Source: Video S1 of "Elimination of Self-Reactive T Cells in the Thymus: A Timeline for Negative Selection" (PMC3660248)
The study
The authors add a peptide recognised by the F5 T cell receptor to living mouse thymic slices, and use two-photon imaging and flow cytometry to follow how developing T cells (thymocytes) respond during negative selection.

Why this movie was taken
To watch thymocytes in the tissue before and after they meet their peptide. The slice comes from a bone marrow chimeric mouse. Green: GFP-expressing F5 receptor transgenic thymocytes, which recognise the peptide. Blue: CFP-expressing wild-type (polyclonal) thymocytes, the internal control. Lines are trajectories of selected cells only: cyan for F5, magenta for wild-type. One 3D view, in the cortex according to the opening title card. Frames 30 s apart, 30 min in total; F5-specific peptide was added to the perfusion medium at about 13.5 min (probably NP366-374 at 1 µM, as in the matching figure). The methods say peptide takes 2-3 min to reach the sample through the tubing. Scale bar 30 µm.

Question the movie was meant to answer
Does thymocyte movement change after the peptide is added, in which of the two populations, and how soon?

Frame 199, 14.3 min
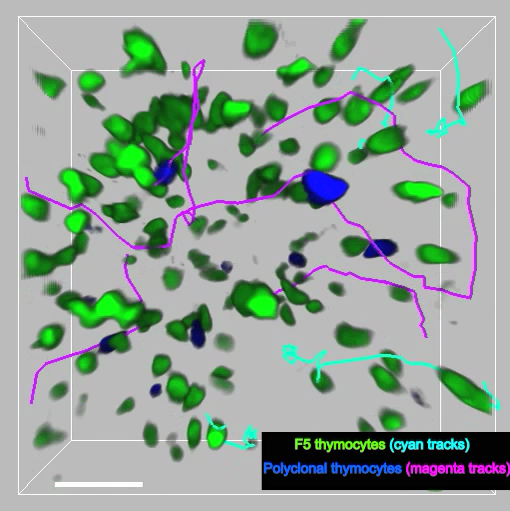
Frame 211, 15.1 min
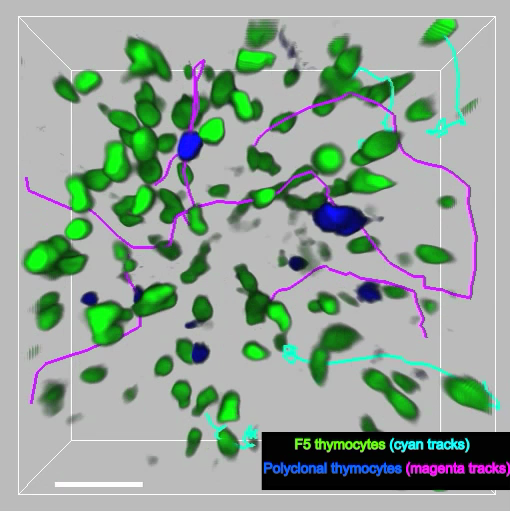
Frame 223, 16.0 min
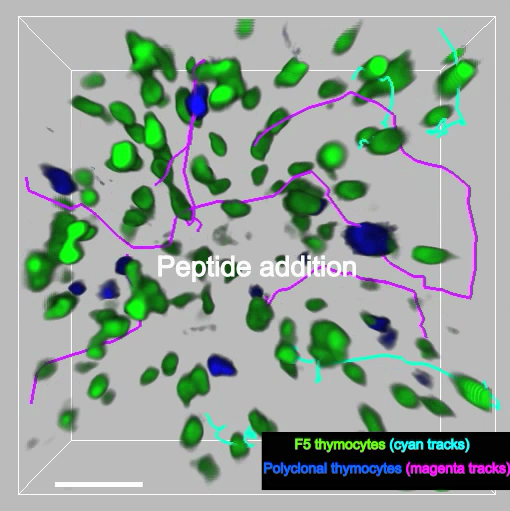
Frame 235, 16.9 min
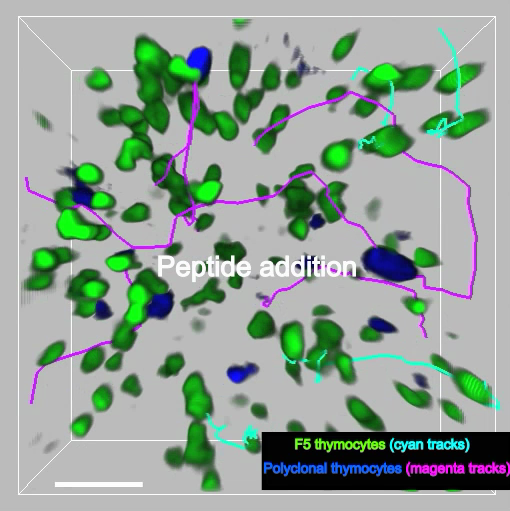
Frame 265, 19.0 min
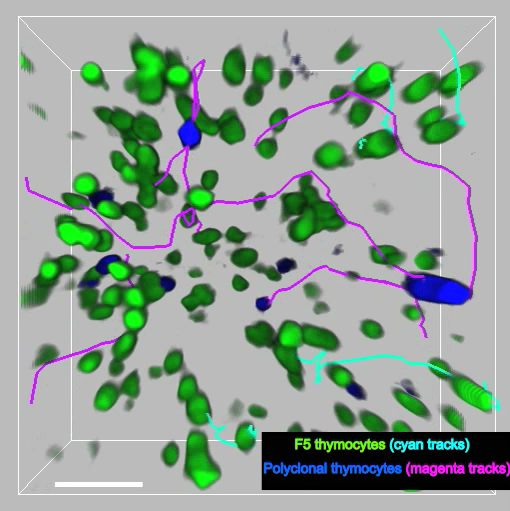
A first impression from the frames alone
F5 cells freeze where they are, almost together, without first gathering at a few sites. The notes' measurements put the rise in nearly still F5 cells (about 55% to about 90%) within one 30 s step, in all parts of the field. In the sheets, F5 cells at 18.0-19.0 min lie scattered, singly and in groups, much as at 16.9 min. If arrest needed a rare professional presenting cell, stops should be staggered as cells meet it. Freezing in place suggests that most F5 cells already touched an H-2Db-bearing surface, perhaps cortical epithelium, dendritic cells or other thymocytes. The timing and pattern are seen; the identity of the presenting surface is inferred. A high peptide dose could produce this synchrony and may not reflect scarce natural antigen.

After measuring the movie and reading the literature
Thymocytes stop where they are, almost together
About a minute after a high dose of their peptide is added, the share of peptide-specific thymocytes staying in place in one imaged cortical volume jumps from 40 of 80 to 73 of 85 between two successive 30-second steps, without detectable large-scale gathering, as the source paper itself largely shows.

Three limits come first. No presenting cell is labelled, so the surface that stops the cells is untested. No control-peptide switch movie is available. And the wild-type cells in this movie also scored as more stationary just after the switch (6 of 52 before, 26 of 59 after), although they had been equally slow at the start without peptide (35 of 75) and later moved again (19 of 68).

The F5 observation is nevertheless clear. Each acquisition is held for six file frames after a 60-frame title, so frame 235 to 241 is 14.5 to 15.0 min; the sheet times are stretched. F5 cells staying in place number 40 of 80 in the step before and 73 of 85 in this one, then 79 of 85 and 72 of 86, in every quadrant. Slow crawling continues (median 3.7 px per step, from 8.7), so this is confinement rather than a full freeze. Three minutes later 69 of the 85 lie within one cell diameter of where they stopped; in earlier windows about 18-20 of about 80 did, with more cells lost.

Large-scale gathering was not seen. The nearest-neighbour index stays near its earlier level, then falls slightly (1.14, 1.11, 1.09). The test would usually catch a quarter of cells converging by 20 px, but not by 10 px.

Other movies support dose-dependent timing. In Video S3 (1 uM) calcium-high objects go from 2 of 15 to 9 of 12 to 12 of 12 in successive acquisitions. In Video S4 (100 pM) the rise takes about 12 min. Video S2 is a weak repeat: F5 cells were mostly slow already (79 of 92 to 85 of 86), while OT-I cells did not change.

The simplest reading is that high peptide loads so much class I that stopping is timed by peptide arrival rather than by a search. Prior contact is inferred only: loading and the stated 2-3 min tubing delay allow a few micrometres of scanning.

The source paper already contains the result. Figure 3A plots scattered in-place stops from this experiment. Figure 4C plots response times, near-vertical at 1 uM and staggered at 100 pM, and the text explains the low-dose delay by the lower chance of meeting adequately loaded presenting cells. Figure S1 shows LysM-GFP+ phagocytes sparser in cortex, only indirectly relevant. What I add is the sharpness of the step, hidden by 150 s smoothing, and a bounded test for gathering. Interest is low.

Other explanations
1. Dendritic cells alone, dense or with long processes: about 0.3 as sole surface; not tested. Against: cortical DCs described as near vessels; Fig. S1 shows LysM-GFP+ cells, which partly overlap DCs, visibly sparser in cortex. Both indirect.
2. Cortical epithelium or a mixture of class I positive cells: about 0.55; not tested. For: all quadrants switch; OT-I cells keep CD69 on slices with about 50% of DCs/macrophages depleted, which is partial depletion and not arrest.
3. Thymocyte or self-presentation: contribution about 0.2; not tested. Against: an abstract says cortical thymocytes do not express MHC I (PMC8052364).
4. Medium-switch, mechanical or focus effect as main cause: about 0.08. For: WT change 6/52 to 26/59 at the same time. Against: WT was equally slow at 0-3.5 min (35/75) and became motile again (19/68) while F5 stayed still; OT-I flat in S2; calcium rise in S3.
5. Rare-APC search with staggered stops: about 0.05 at this dose; fits 100 pM.

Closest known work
PMC3660248 (source, opened) is the nearest: same movie, same arrest, near-synchrony, dose dependence and APC-encounter logic. Left as new: only the one-step time resolution and a bounded gathering test.
PMC6957271 (opened, passages): peptide-induced negative selection in slices; about 50% phagocyte/DC depletion leaves CD69; no arrest timing in passages read.
PMC6525199 (opened, passages): tissue-restricted antigen in medulla; 98% of activated thymocytes touched AIRE+ mTECs or DCs, and only a subset was activated; different regime.
PMC4528182 (opened, passages): review, DCs as likely mediators of cortical deletion, near vasculature.
PMC6743022 (abstract only): lymph node T cells, immediate arrest on DCs at high pMHC, transient contacts at lower pMHC.
PMC8052364 (abstract only): cortical thymocytes do not express MHC I.

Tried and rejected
Backward tracing of linked tracks for exact stop times: gaps and swaps spread the times artificially; so no per-cell stop-time distribution is claimed. S3/S4 mask overlap as motility: insensitive because colour changes with calcium. First gathering simulation moved all cells; repeated with a quarter and a half, which narrowed the claim. WT bystander pause: real in the pixels (6/52 to 26/59) but not attributable to peptide, since WT scored 35/75 before any peptide. Upper-left lag: present with the linker, absent with local correlation. Repeated frames and drift as the cause: excluded. Automatic scale-bar reading failed, so um values use my reading of about 87 px for 30 um.

